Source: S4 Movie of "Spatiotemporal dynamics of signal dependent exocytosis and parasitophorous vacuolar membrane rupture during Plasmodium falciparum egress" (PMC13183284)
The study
The authors film live P. falciparum blood-stage parasites in human red blood cells to follow secretion of egress vesicles (exonemes) and the parasitophorous vacuolar membrane (PVM), which encloses the parasites inside the host cell, around the time daughter parasites (merozoites) leave.

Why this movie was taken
Earlier recordings had one frame every 30 s; this one was taken every 4 s to follow the PVM more finely. The line is PfEXP2-mRuby3/PMX-SEP, at the late schizont stage. Left column: transmitted light (DIC). Right column: EXP2-mRuby3 (magenta), marking the PVM. The line also carries PMX-SEP, a pH-sensitive exoneme reporter, but no separate colour for it is visible in the frames shown. Schizonts were probably held with a reversible PKG inhibitor (compound 1), then washed and imaged at 37 °C; the caption does not say so. Four rows, apparently four separate recordings; only the top row still has an image in the last frame, so the others seem to be shorter. Printed clock 00m00s to 20m00s. Scale bar 5 µm.

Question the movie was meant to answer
How do the shape and continuity of the PVM change over time in late schizonts, and when and where does any change occur?

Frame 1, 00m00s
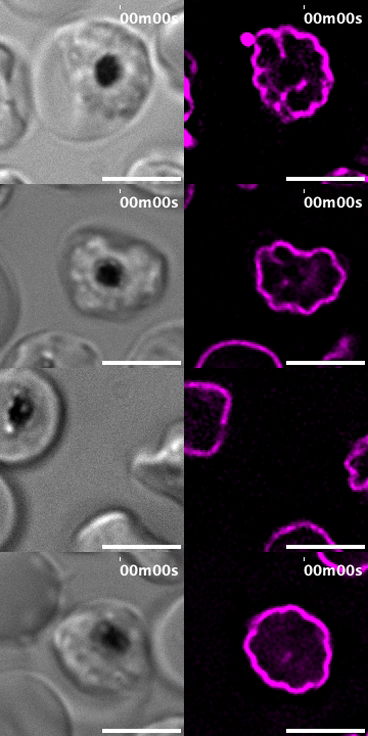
Each late schizont is a set of nested compartments: daughter merozoites packed around a residual body holding the haemozoin crystal (the dark mass in DIC), enclosed by the PVM, with the red cell's remaining cytosol and membrane outside. EXP2 forms nutrient pores in the PVM and is part of the protein-export machinery, so its mRuby3 tag outlines this membrane. From other work, activated PKG triggers exoneme discharge, releasing the protease SUB1, which plasmepsin X (PMX) has matured, into the vacuole; the PVM then breaks down before the red cell membrane opens. Frames every 4 s should help separate reshaping of the PVM from its rupture.

For now the vacuoles look closed, with EXP2 essentially continuous around them in this optical section. In the top cell the PVM hugs its contents in tight scallops and folds inward, probably between merozoites, while the round host cell keeps a clear zone of cytosol to one side. The second cell's PVM is broadly lobed; the bottom one is rounder with shallow waves, so these schizonts may differ in stage or packing. In the third row only partial cells lie at the edges. A bright EXP2 bead on the top vacuole could be a PVM bleb or membrane extension. No egress is visible yet.

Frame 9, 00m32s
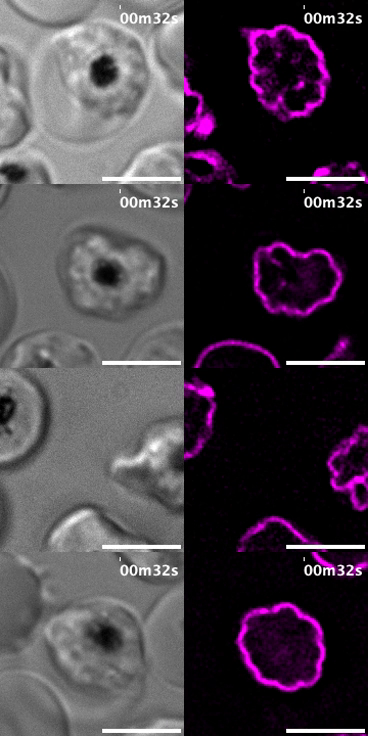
The PVMs remain closed but are not static: all the vacuoles in view keep an essentially continuous EXP2 outline, while folds and extensions change over seconds. The top schizont starts with two deep EXP2 strands running inward; the one nearer the bleb fades from 16 s and is gone by 28 s, while the hooked one on the far side stays. This may be a fold being drawn out, or one tilting out of the section.

The bright bead stays beside the top vacuole until 16 s and is gone by 20 s, leaving a pointed corner in the PVM. This supports a flexible, tethered bleb or tubule that swung out of the optical plane or was drawn back; a single section cannot tell which. Neighbouring infected cells carry similar mobile bodies, so such extensions need not signal rupture.

The bottom PVM becomes slightly more scalloped, although a small focal shift could look the same. The second vacuole barely changes. In the third row, a schizont with a deeply lobed PVM drifts into view. Haemozoin stays compact and the host cells remain intact.

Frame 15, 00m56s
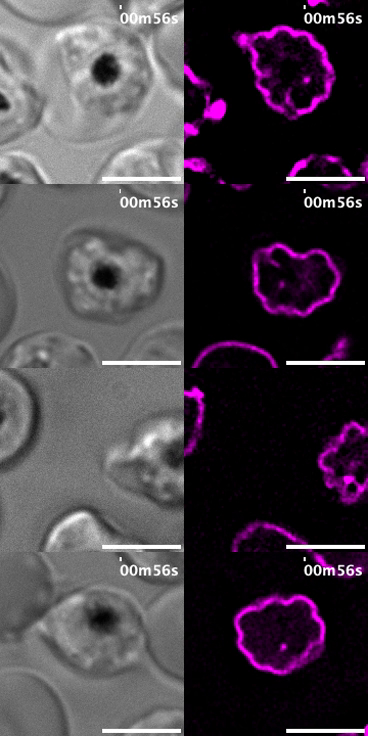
The top schizont's PVM extension is persistent and tethered, not shed: a short spur shows at the same corner at 44 s, and by 56 s an EXP2-rich knob sits there again. That favours a flexible bleb swinging through the optical plane, although retraction and regrowth remain possible. A neighbouring infected cell supports this, since its much larger EXP2 body shifts from frame to frame and by 52–56 s is clearly joined to its vacuole by a thin neck. These are probably reservoirs of surplus PVM, not products of rupture.

The bottom vacuole shows deeper scallops, an obliquely cut, doubled-looking membrane on one flank and a small internal EXP2 spot. Its host cell outline and haemozoin shift at the same time, so the cell is probably turning, exposing different folds, though real tightening around merozoites is possible. The third-row schizont drifts further in, its PVM deeply folded with bright foci where folds meet. The second is nearly unchanged. All PVMs still look closed.

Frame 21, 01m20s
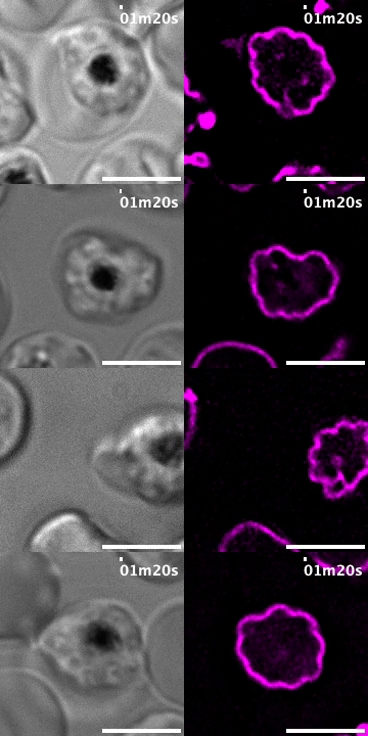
The vacuoles remain closed, while the PVM extensions show they are hollow, tethered and very mobile. The top schizont's spur alternates between a compact knob (1m00s, 1m08s), a faint blur (1m04s, 1m12s), a pointed corner (1m16s) and a detached-looking wisp at 1m20s. Reversals within 4 s fit a flexible bleb flicking through the optical plane better than repeated retraction and regrowth. A neighbour's large EXP2 body likewise smears from 1m04s to 1m12s and is compact again by 1m16s, so the smear was motion or defocus, not membrane bursting. Another neighbouring extension resolves into a ring-tipped stalk, as expected of a membrane-bound bleb rather than a solid EXP2 aggregate.

The bottom PVM loses its doubled flank and internal spot, leaving a single scalloped outline as its host cell shifts in DIC, supporting rotation. The third-row schizont's bright fold now includes a small EXP2-lined loop, probably PVM wrapping part of a merozoite or folding on itself. The second barely changes. No sustained gap or egress is visible.

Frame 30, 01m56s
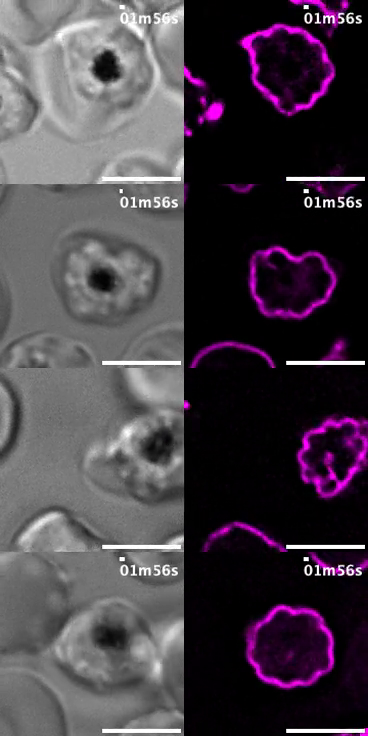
The vacuoles stay closed, and the PVM is clearly seen reaching inward as well as outward. In the second schizont, a thin EXP2 strand beneath one lobe curves inward and partly encircles a dark, rounded space. It has been there since the start; a separate EXP2 spot deeper inside fades by 1m48s, probably leaving the section. The strand is probably an infolding of PVM between merozoites. The third-row schizont, drifting further into view, shows the same organisation more strongly, with EXP2-lined strands and loops reaching deep among its contents. Internal EXP2 therefore need not mean PVM fragments.

The top schizont seems to be losing such folds. Its remaining hooked strand dwindles to a short stub, its scallops are shallower, and its outline now fills about 91% of its convex envelope, against about 81% at the start. This could be the beginning of smoothing, though a slow turn may contribute. Its extension is still tethered: a spur at 1m36s and 1m52s, then a bright point joined to the vacuole at 1m56s. The bottom PVM keeps its shallow scallops while its host cell shifts. No lasting gap or egress is visible.

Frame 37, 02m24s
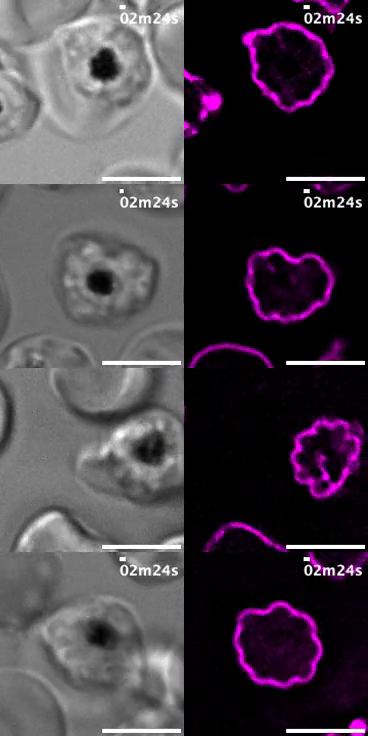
The PVMs stay closed. The top schizont goes on losing its folds: the hooked inward strand fades out by about 2m08s, scallops flatten along much of its edge, and the outline fills about 94% of its convex envelope by 2m24s, up from about 81% at the start. A steady trend over two minutes is hard to put down to turning alone, so the membrane is probably being smoothed, without an obvious increase in the vacuole's overall size.

The bottom schizont's change looks more like a turn. Its blurred, obliquely cut flank persists to about 2m08s, then sharpens by 2m16s into an evenly scalloped outline while its host cell drifts. Each scallop probably caps an underlying merozoite, though the merozoites are not separately labelled.

In the second schizont, the infolded strand dims while the outer PVM stays continuous, which fits a thin fold leaving the optical plane. The third-row vacuole is now almost wholly in view, with internal folds still running deep. The top schizont's tethered bleb is a faint wisp at 2m00s and a compact knob at 2m20s. Haemozoin remains compact, with no egress.

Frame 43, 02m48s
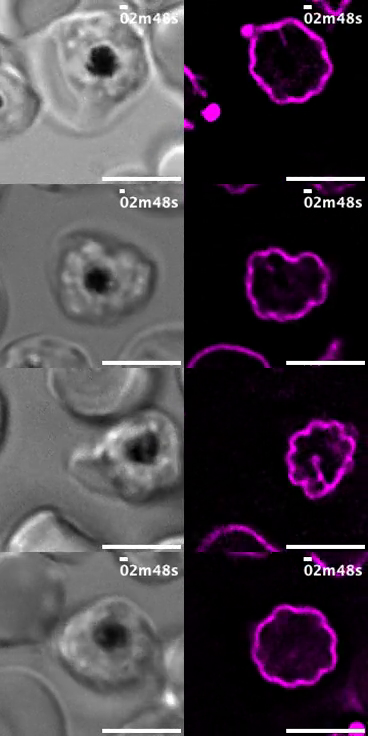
The top schizont's PVM keeps one thin inward fold while the rest of its outline smooths. An EXP2 strand, faint at first, runs in from the edge beside the bleb by 2m32s and is still there at 2m48s; a strand near this place was lost within the first half-minute. It probably lies in a cleft between merozoites and has tilted back into the section, so new infolding is not shown. Meanwhile the scallops along much of this vacuole have flattened into longer, straighter stretches, so folds are probably being taken up even though one remains. The outward bleb stays in view as a round knob, looks separate at 2m44s and touches the PVM again at 2m48s, which fits a thin neck leaving focus rather than scission.

The bottom PVM's blurred flank returns at 2m28s and sharpens again by about 2m44s as its host cell shifts, further supporting rotation. The second PVM changes little, and the third keeps its deep, branching internal folds. Haemozoin remains compact in all four, with no lasting PVM gap or egress.

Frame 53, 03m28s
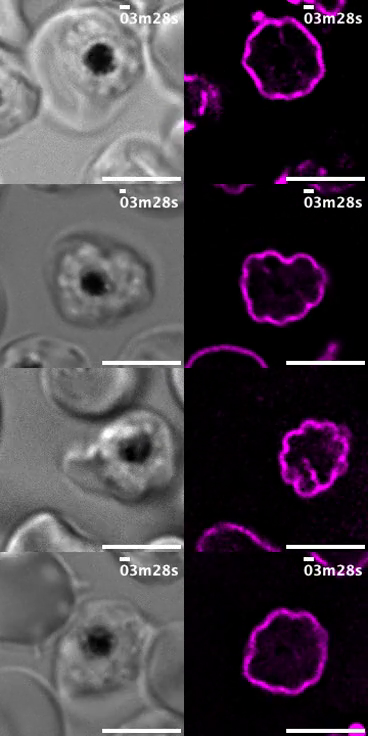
The PVMs remain closed while the schizonts shift and turn. The top schizont's bleb moves around the vacuole, from its corner at 3m00s to nearer the top by 3m08s, and ends as a small, uneven knob. The inward EXP2 strand keeps its place, so in-plane rotation of the whole vacuole cannot explain this. The bleb probably swung on its neck, though its base may have slid along the PVM.

A neighbour's compact EXP2 body gives way at 3m20s to irregular strands that persist to 3m28s. That cell also shifts in DIC, so a new, perhaps grazing, section is likelier than PVM breakdown, but its rupture cannot be excluded.

The bottom host cell becomes angular as its PVM reshapes from evenly scalloped to indented on one side. By 3m20s the opposite flank blurs and a dark void appears in the faint internal signal, probably the haemozoin region entering focus. This favours rotation, perhaps with some deformation. The second PVM barely changes, and the third keeps its deep folds. No egress is visible in the four schizonts.

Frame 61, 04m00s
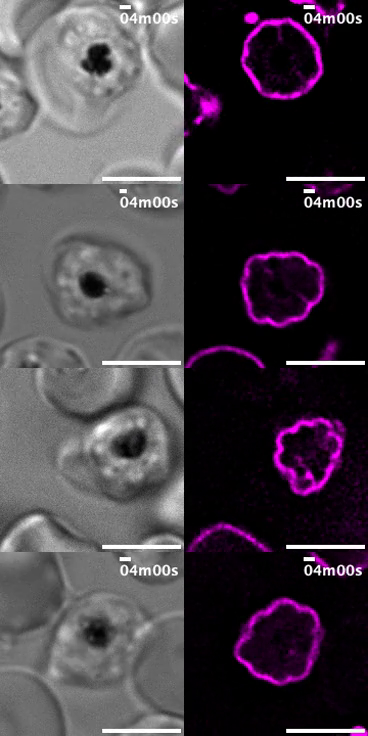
The PVMs are still closed, and the second and third schizonts now change shape. The second's broad notch between two lobes flattens in one step between 3m36s and 3m40s, while a thin EXP2 strand appears running inward from another flank and stays to 4m00s. The haemozoin shifts at the same step, so the schizont probably turned, hiding one cleft and exposing another; relaxation of the PVM could add to this. In the third, the long internal fold that had crossed much of the vacuole shortens between about 3m20s and 3m48s to a stub beside its small loop, with no comparable jump of the cell. That favours a fold being drawn out, though a slow tilt is not excluded.

The top schizont's bleb touches the vacuole at 3m44s, sits apart at 3m48s, is joined again at 3m52s and apart from 3m56s. Such quick reattachment favours a neck moving in and out of focus over scission. Its inward strand remains. Its neighbour's scattered strands gather into one bright body by 3m56s, which weakens the case for rupture there.

The bottom vacuole draws out to a blunt corner by 3m48s within its angular host, then regains some scallops. No egress is visible.

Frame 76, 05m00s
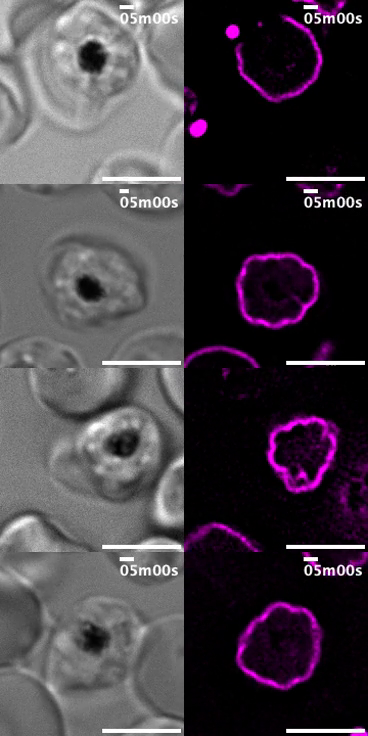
The top schizont's PVM has ruptured, the first convincing opening in the movie. Its outline, smoothing since the first minutes, is almost circular by 4m32s, and the inward strand shrinks to a spot by about 4m40s. The ring is still closed at 4m56s; at 5m00s a wide gap lies beside the bleb, so the tear opened within one 4 s step. The remaining rim dims by about a fifth at the same step, too suddenly for bleaching; membrane spreading or loss of EXP2 from the rim might explain it. Folds were probably drawn out as the vacuole rounded, a step described before PVM rupture in other work (PMC11731718). One section cannot show where the tear began. In DIC the merozoites stand out more, but the host cell is intact and haemozoin compact, so the PVM opened before the red cell membrane. The bleb touches the rim as late as 4m52s, so its tether lasted almost to rupture.

The second and third PVMs stay closed but are smoothing too. The third's folds shrink to one small triangular loop as its outline fills out, and the second keeps only a short inward strand. The bottom one becomes rounder, which could be turning or early smoothing.

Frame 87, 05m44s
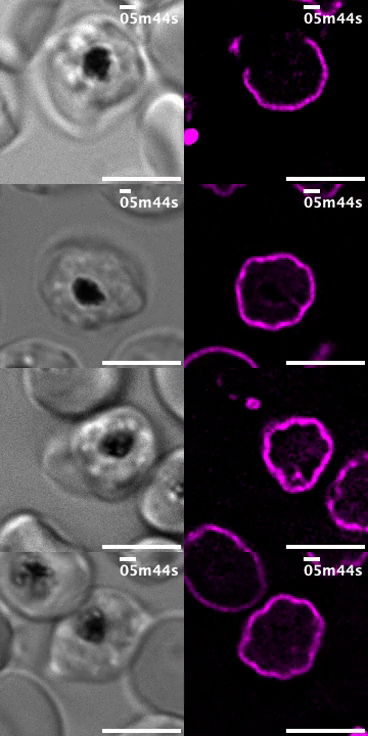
The top schizont's PVM stays open, which confirms the rupture: the gap beside the bleb is present throughout and widens modestly by 5m44s. The remaining EXP2-lined membrane keeps a smooth, sharp cup shape without visibly curling or fragmenting, so the membrane is probably receding from one opening rather than dissolving everywhere at once. Lateral loss of EXP2 or a slight turn could also enlarge the gap in this section. The host cell outline is intact in DIC and haemozoin remains compact, so the parasites have now spent at least 44 s inside a closed red cell with a breached vacuole. The bleb is compact until 5m36s, then irregular by 5m40s, perhaps collapsing or tilting.

The second and third PVMs stay closed while their outlines go on filling out. The second is now nearly convex, with a short inward strand left; the third reaches about 90% of its convex envelope, up from below 80% three minutes ago, but keeps one small fold and some lobes. A steady trend in both points to smoothing rather than turning. The bottom PVM regains scallops as an infected neighbour moves against its host, so its earlier rounding was probably turning or deformation. A small ring-like EXP2 body enters focus near the third, its attachment unclear.

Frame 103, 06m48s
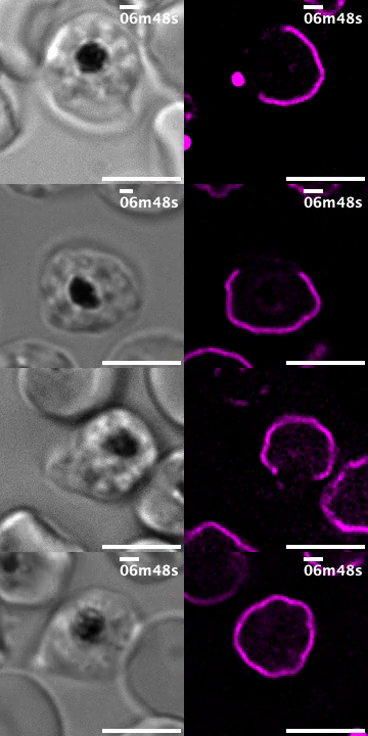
The second and third PVMs rupture almost together: the third is closed at 6m04s and open at 6m08s, the second closed at 6m08s and open at 6m12s. Each tear therefore opens within one 4 s step and leaves a sharp cup with one main gap, so a local tear that spreads fast fits better than breakdown all over. The remaining rims dim by roughly a fifth to a third at the same steps, as the top one did, too suddenly for bleaching. Both vacuoles had been smoothing for minutes, but the third was still lobed, so complete rounding is not needed. The last inward strands disappear, probably as stored folds relax. The third vacuole opens where its bright fold lay, and small EXP2 fragments remain nearby; the fold may have been a weak or strained site, though one section cannot prove that.

In DIC, granular contents spread into the third host cell's formerly clear cytosol by 6m48s, and the second host becomes rounder, suggesting that merozoites are moving into space the PVM had denied them. The top PVM recedes to roughly a half-circle, so loss continues slowly after opening. These host cells still look intact. The bottom PVM remains closed, and its scallops soften by 6m48s, possibly before rupture or from turning.

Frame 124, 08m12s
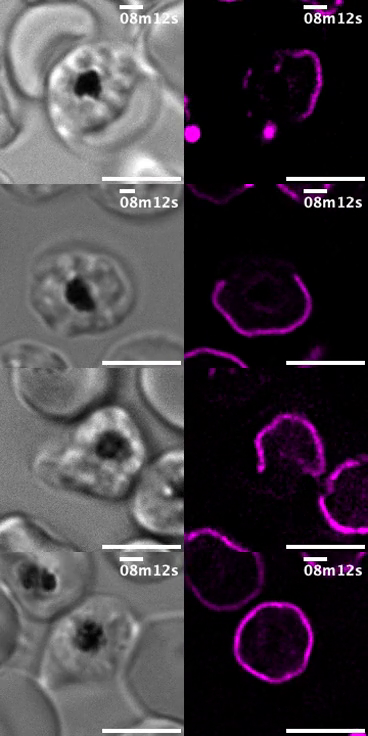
The bottom schizont's PVM is rounding up while still closed. Its remaining scallops flatten gradually, leaving an almost smooth, circular EXP2 outline by 8m12s with little obvious change in diameter, although its host cell stays angular. Folds are therefore probably being drawn out by pressure or loosened contact with merozoites, as in the top schizont before rupture, but turning is not excluded.

The top PVM keeps receding. Until about 7m44s its opening and bleb swing around the parasites together, suggesting rotation of the vacuolar remnant. By 8m00s the arc is shorter, small EXP2 fragments lie across from it, and the bleb looks irregular. In DIC the parasites sit beside a clear crescent of host cytosol, so a tilt contributes; fragmentation is likely but partly a matter of section.

The second cup opens only slightly wider. The third becomes an arch with an irregular flank, while granular contents fill its host's extension. Rupture was fast, whereas later loss takes minutes. All four host cells still look intact.

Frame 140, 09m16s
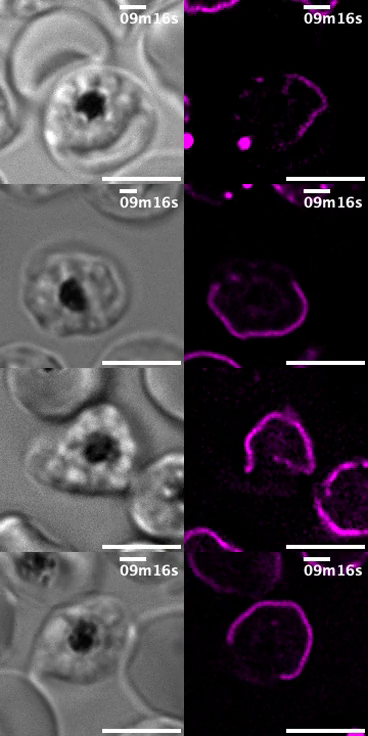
The bottom schizont's PVM now ruptures, so all four vacuoles have opened inside apparently intact host cells. Its EXP2 outline is closed and almost circular at 8m56s; at 9m00s it is angular, about a third dimmer and broken or very faint on one side, and a clean-edged gap is plain by 9m08s. The abrupt dimming, also seen when the other three opened, is too fast for bleaching. The preceding rounding was therefore probably a real pre-rupture change; all four vacuoles lost folds before opening, this one and the top one most completely. The gap faces the host's tapered corner, and the third vacuole also opened toward its host's extension; uneven support or strain from host shape might influence where a tear appears, but this is a guess.

The top PVM remnant becomes thinner, angular and beaded, with scattered EXP2 specks, suggesting slow fragmentation or dispersal, although turning contributes. Its bleb smears from 8m44s to 9m04s but is compact at 9m16s, so its earlier irregularity need not have meant collapse. The second cup changes little; the third keeps its arch, with a short EXP2 strand crossing its base. No merozoites have escaped.

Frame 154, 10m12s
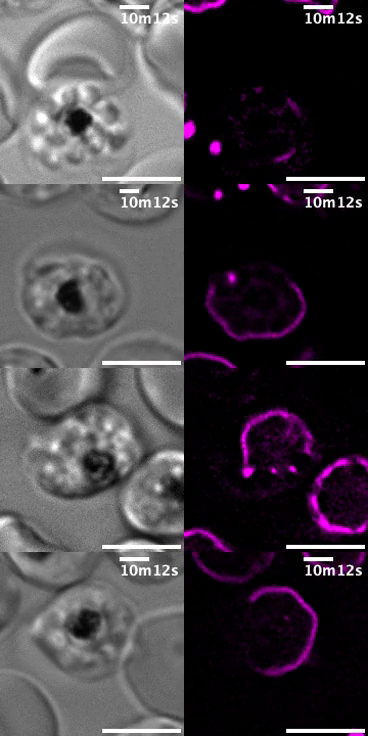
The top schizont's red cell membrane has now probably been breached, about five minutes after its PVM opened, so the two barriers fail in separate steps. At 10m04s the host still has an outline, tightly filled by parasites, with its clear crescent of cytosol gone. By 10m12s that outline is lost and individual merozoites stand out in DIC. This sudden contrast change fits haemoglobin leaking out; DIC cannot separate poration from full rupture. The merozoites remain clustered around haemozoin, so they have not dispersed. In other work, SERA6 cleaves the spectrin cytoskeleton before rupture. The remaining PVM arc, continuous until 10m04s, breaks into short EXP2 pieces at the same step, perhaps pulled apart as the parasites shift.

Bright EXP2 beads gather along the third vacuole's opening, suggesting that free edges curl or vesiculate, while its host rounds up. A similar spot brightens in the second vacuole's gap. The bottom PVM recedes further. These three hosts still look intact.

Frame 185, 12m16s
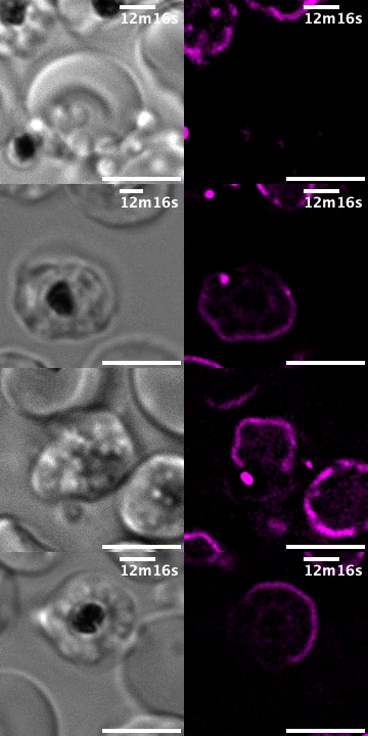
The top schizont completes egress in two steps. After its host outline is lost, its merozoites stay clumped until 10m32s; the clump then bursts open at 10m36s and is scattered by 10m44s, so dispersal takes about 10 s after a pause of about 20 s. In other work the red cell membrane first becomes permeable and then ruptures (PMC8167364), so a leaky membrane or cytoskeleton may have held the merozoites during the pause, though DIC does not show it. By 10m52s some lie against a neighbouring red cell, and by 12m16s the haemozoin, presumably still in its residual body, stands apart from them. Only sparse EXP2 specks remain nearby, so little PVM travels with the merozoites in this section. Their contact with the neighbour may be early attachment, but no invasion is seen.

The third PVM remnant becomes narrower and box-like and its mouth partly closes, while one edge bead stays large; the remnant may be curling inward, or turning. The bottom arc shortens slightly and dims. The second also dims, and faint EXP2 now almost bridges its gap, more likely tilt or curled membrane than resealing. Bleaching could contribute to dimming. These three hosts remain unbroken in DIC, their merozoites confined.

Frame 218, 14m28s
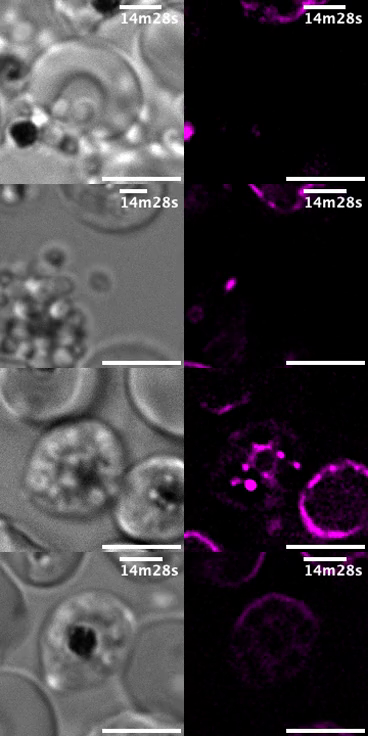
The second schizont has now breached its red cell membrane, about 8 min after its PVM opened, against about 5 min for the top one, so the delay between the two barriers varies. Its host is intact at 13m44s; by 14m08s the cell outline is gone and distinct merozoites ring the haemozoin, as expected if haemoglobin has leaked out. The EXP2 cup is still largely continuous then, so extensive PVM fragmentation is not required for red cell breach. By 14m28s the merozoites have shifted as a loosened mass, with two small bodies, probably merozoites, already separate. The cup is no longer recognisable, leaving one bright EXP2 bead.

The third PVM remnant shrinks to a small, irregular ring while beads multiply around it, which favours curling and vesiculation of free edges, though turning contributes; its host is rounder but intact. The bottom arc fades into a faint mesh that leaves merozoite-sized spaces dark, so this EXP2 lies between merozoites rather than inside them. The total EXP2 signal of the schizont hardly changes meanwhile, so membrane has probably been redistributed, as small pieces or a tilted, folded sheet, rather than lost; its host is intact. The top merozoites show no clear invasion.

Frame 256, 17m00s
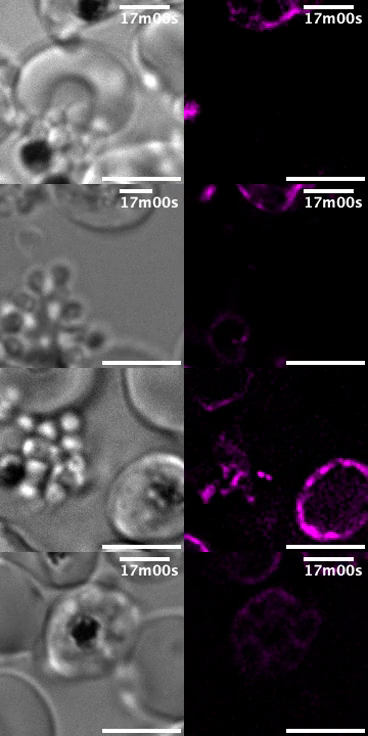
The third schizont's red cell membrane now fails. Its host is whole at 14m28s, but by 14m52s the outline is gone and distinct merozoites stand free. That is about 8.5 min after its PVM opened, close to the second schizont's delay. Its merozoites loosen into a grape-like cluster but are still together beside the haemozoin two minutes later, so barrier loss and dispersal are separable; they may adhere to one another or to remnants. EXP2-rich beads and strands stay among them, unlike the sparse specks left by the top schizont. A neighbouring infected cell keeps a bright, closed PVM, so bleaching alone cannot explain the loss.

The second cluster thins slowly. A faint EXP2 ring, wider than a merozoite, persists within it, perhaps a PVM remnant closed into a vesicle. The bottom host remains unbroken nearly 8 min after PVM opening, its EXP2 mesh steady, which argues against a brief tilt. The top merozoites crowd against the cupped neighbouring red cell without visible invasion.

